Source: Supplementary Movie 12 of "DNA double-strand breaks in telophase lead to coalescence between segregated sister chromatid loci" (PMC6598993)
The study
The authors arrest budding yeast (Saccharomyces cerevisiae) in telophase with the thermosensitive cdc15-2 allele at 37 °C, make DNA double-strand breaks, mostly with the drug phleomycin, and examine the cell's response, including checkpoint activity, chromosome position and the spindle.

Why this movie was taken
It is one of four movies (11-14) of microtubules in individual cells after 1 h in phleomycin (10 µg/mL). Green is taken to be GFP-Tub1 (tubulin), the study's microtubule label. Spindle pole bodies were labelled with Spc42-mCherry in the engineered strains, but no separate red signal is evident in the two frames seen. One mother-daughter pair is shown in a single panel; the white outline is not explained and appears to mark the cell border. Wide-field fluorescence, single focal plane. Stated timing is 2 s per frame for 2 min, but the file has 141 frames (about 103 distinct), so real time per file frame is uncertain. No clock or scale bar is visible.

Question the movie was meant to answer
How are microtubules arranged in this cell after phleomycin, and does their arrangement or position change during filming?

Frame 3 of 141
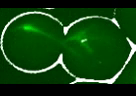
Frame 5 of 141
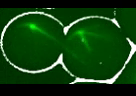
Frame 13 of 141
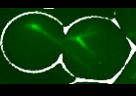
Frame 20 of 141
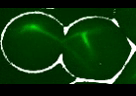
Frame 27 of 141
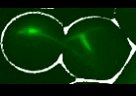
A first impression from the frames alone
A filament much longer than the pole-to-pole distance overshoots the partner pole. Seen: in frames 5-29 a faint filament continues the far pole's strand straight through the neck and deep into the other body. By eye in frame 13, the combined length from the far pole is about one and a half times the projected pole separation. The notes report the bypass but not this excess length. The crossing strand later looks shorter (frames 89, 97, 104). Inference: microtubules may keep the length of an earlier, more extended spindle, so this spindle may have shortened before filming began. Growth after losing partner contacts, or an astral microtubule entering the other body, are alternatives.

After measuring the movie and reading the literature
Microtubule runs past the opposite spindle pole
In one DNA-damaged, arrested yeast cell, a faint microtubule in line with one pole's bundle crosses the neck and reaches roughly 1.4-1.6 times the distance between the poles for about 16 seconds, but the movie cannot tell whether it is an old spindle fibre, a regrown one, or one from outside the nucleus.

What cannot be tested comes first: this movie has no pole marker, no nuclear envelope marker, no depth, no pre-drug frames and no mark of polymer age. It can show geometry, not cause.

The cell is arrested in telophase and has had one hour of a DNA-breaking drug. Undamaged arrested cells carry one long straight bundle. Here each pole has its own spray of microtubules, and a faint filament continues the left pole's strand through the neck and past the right pole.

The filament is real. Its ridge score is 4.1-6.0 in frames 5-25, against at most 2.0 in blank cytoplasm. In 8 of the 10 distinct exposures between frames 5 and 27, the path from the left focus to the tip is 1.36-1.60 times the distance between foci, close to the reader's 1.5. At the strictest threshold 7 of 10 still exceed the pole distance and 3 do not; a second method gave 1.13-1.54 in 8 of 10 and failed in 2. On an inferred scale, frames 5-22 give 6.2-6.9 against 4.0-4.7 um. A line held to the left strand overshoots again later, 1.44 at frame 89, and falls to 1.01 by frame 101, so the later shortening is also seen, with focus and bleaching as caveats.

Straightness is less sure. The pieces join within 1 px, with a 4-10 degree bend, in frames 13-25, but three fits bend by 17-24 degrees and the two angles do not covary (r = 0.10).

It is clear in 1 of 4 cells. Movie 11 has a similar-looking extension, ratio 1.54-1.65, but it swings about the near focus as an astral microtubule would. Movies 13 and 14 show no overshoot.

The paper already reports that poles approach from about 9 to about 6 um and that interpolar microtubules misalign. Its Fig. 5a shows this very cell with the strand passing the partner pole. It does not compare lengths, and its model draws interpolar microtubules broken up and shortened. The nearest outside result is X-shaped crossing in fission yeast lacking kinesin-5 activity.

I think a bypassing interpolar microtubule in a shortened spindle is most likely (about 60%), with an astral microtubule next (25%). That the polymer is old is only about 20% likely: pure retention needs a former overlap of 3-4 um, and the later draw-back fits a dynamic end. What is new is one measured cell. Z-stacks from before drug, an envelope marker and a photobleached mark would decide.

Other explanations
1) Astral microtubule of the left pole passing through the neck, about 25%. For: its ridge contrast is about one-third of the left strand's in frames 13-25; the paper infers more astral tubulin; Movie 11's extension pivots. Against: in line with the spindle strand early and late. Not excluded.
2) Two filaments lined up in projection, about 12%. For: single plane, bends, r = 0.10, and in frames 15-25 a right-pole arm meets the same point. Against: junction gap of 1 px or less in frames 13-25, separate arm in frames 5-8, same alignment again at 85-97.
3) Regrowth after losing partner contacts (can accompany the best reading), about 50%. No growth phase was resolved; apparent tip changes early on depend on threshold and focus.
4) Noise or compression artefact, under 3% (blank-search control).
5) Tilt of the pole axis out of plane may inflate the ratio; size unknown, since there is no z information.

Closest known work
Nearest: PMC6598993 (source; opened), same cell, same bypass and population spindle shortening; left over is the overshoot measurement in one cell. Nearest outside it: PMC6533735 (opened), fission yeast spindles reassembling, where microtubules from the two poles often cross in an X without bundling when kinesin-5 Cut7 is inactive; same unbundled geometry, different stage and species, no excess-length result in the passages read. PMC9018073 (opened): fission yeast anaphase B, stable from pole to midzone, dynamic beyond, collapse on loss of overlap. PMC5584168 (opened): bent, collapsed or broken metaphase spindles without She1. PMC3983083 (opened): astral microtubules pivot about the pole; supports rival 1.

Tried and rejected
Automatic tip finder with a 3-SD threshold failed in frames 15, 27, 82, 87, 101, 104 and gave 0.86 at 92. Late fits in a check ran onto the right pole's arm and were replaced by; there, frame 106 (1.49) also lies only 2.9 px from the right focus and is not used. Rigid-rod angle test: r = 0.10 over 10 frames, against one rigid filament though affected by poor fits at 5, 10 and 27. Movie 11 as a replicate: rejected because the extension pivots about the near focus. Growth speed: not quoted, tip position is threshold-dependent.

